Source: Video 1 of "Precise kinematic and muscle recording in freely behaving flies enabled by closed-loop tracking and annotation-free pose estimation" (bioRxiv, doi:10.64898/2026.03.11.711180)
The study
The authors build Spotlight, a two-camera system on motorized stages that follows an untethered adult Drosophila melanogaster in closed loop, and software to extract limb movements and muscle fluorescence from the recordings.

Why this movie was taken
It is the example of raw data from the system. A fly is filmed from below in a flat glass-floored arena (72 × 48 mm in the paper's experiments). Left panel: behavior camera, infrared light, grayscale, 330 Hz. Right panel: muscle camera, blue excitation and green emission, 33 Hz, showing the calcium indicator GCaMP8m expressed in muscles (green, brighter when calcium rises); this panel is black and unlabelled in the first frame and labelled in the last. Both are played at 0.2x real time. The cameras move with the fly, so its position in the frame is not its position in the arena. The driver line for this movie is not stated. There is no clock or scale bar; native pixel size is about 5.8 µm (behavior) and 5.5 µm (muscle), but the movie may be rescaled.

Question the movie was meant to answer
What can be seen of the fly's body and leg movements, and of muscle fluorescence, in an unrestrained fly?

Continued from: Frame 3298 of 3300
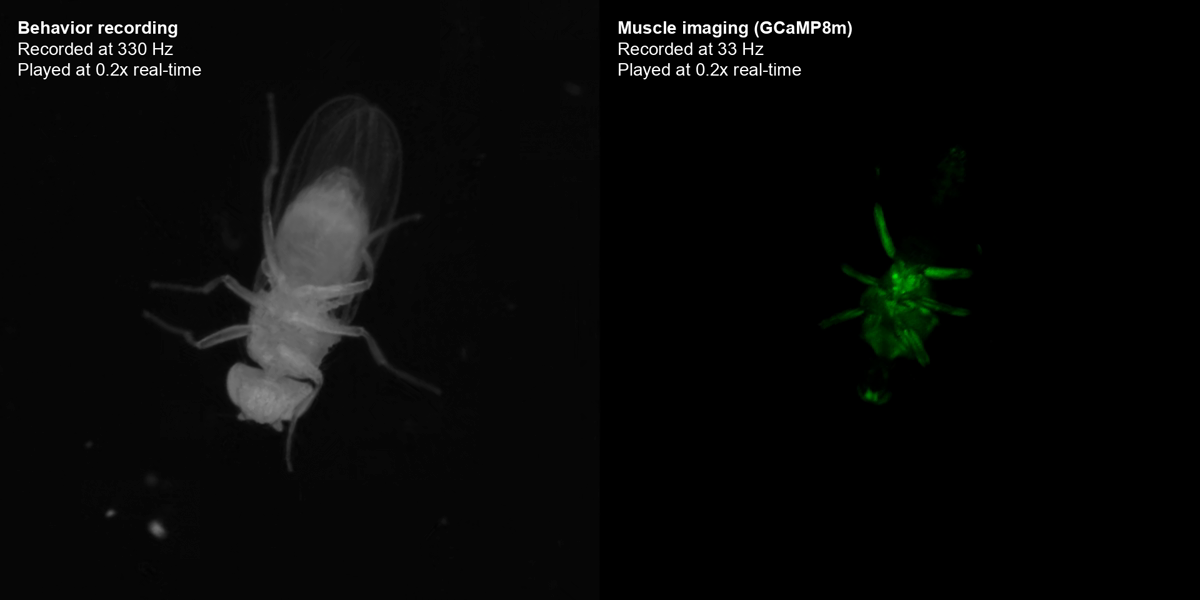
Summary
The fly walked by coupling six legs through nerve-cord motor circuits, whose motor neurons drive calcium entry and contraction in leg muscles. The muscle panel refreshes every 10 frames, as expected for 33 against 330 Hz, so one movie frame is one behavior frame and the movie lasts 10 s.

Two modes of behavior alternate. In the first, the fly halts, sometimes backs up, and pivots. It stood still for about 0.35 s before frame 475 and for about 0.1 s near frame 1200, retreated around frames 640-670, 845-870 and 2635-2690, and turned sharply around each. In the second, from about 4.2 to 6.9 s, it walked forward on an alternating tripod with a stride of 0.08-0.1 s and turned, in drifts and swings, without losing that rhythm. At about 7.1 s a front tarsus reached a probable wall; the fly backed off, hesitated for about 0.3 s, touched again and left. Several halts brought a nose-up or rolled trunk (frames 205-247, 650-700, 2380-2480, 2640-2730 and 3037-3145).

GCaMP8m marked the hind femora and leg bases most strongly. It fell when the fly stood still, and rose in the front coxae when the body pitched up or rolled. Descending signals probably select between these modes, but no neurons were imaged.

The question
The movie answers clearly for movement and partly for muscle. Heading, body pitch and roll, and all six legs down to the tarsi can be followed, with tripod exchange clearest between frames 1534 and 2234. GCaMP8m resolves individual femora, leg bases and, when the body pitches, front coxae. The firmest muscle result is the pause at frames 360-475: all legs dim, the hind femora by a quarter to a third and the leg bases by about 40 percent, while the abdomen does not. Step-by-step activation is not resolved: a hind femur looks longer when it trails, but its brightness changes by only about 15 percent at most, and not consistently between sides. GCaMP8m half-decay, 137 ms in fly visual neurons (PMC10060165), outlasts a stride. Flexors and extensors cannot be separated, tibiae and tarsi give little signal, and debris glows too. Near the wall the muscle view is briefly cut off (frames 2251-2287). Frame 1 has no muscle data.

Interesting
1. Front-coxa signal roughly doubled whenever the trunk pitched nose-up or rolled, at the wall and on open floor, and fell when the fly levelled. Muscles may be bracing the raised fore-body, or the coxae may simply face the camera better. I am fairly sure of the pairing, unsure of the cause. Test with a GFP-only control filmed through the same postures and a side camera.

2. Turns came in two forms: pivots with halting or retreat, and swings added to forward strides. Other work separates these as pivots and swerves, with different inner and outer stride changes driven by different descending cells (PMC12778575), and retreat by moonwalker neurons (PMC7710706). I am fairly sure of the two forms here, much less of the mechanism. Test by silencing each cell type in this arena.

3. The same hind femur was brighter than its partner for most of the movie, whether inner or outer in the turn, yet the two became equal at frames 655-697 and nearly equal after 2860. Turn side and indicator level alone therefore do not explain it. Unequal tone, load or focus are possible. I am moderately sure of the pattern. Test with a co-expressed calcium-insensitive red protein in many flies.

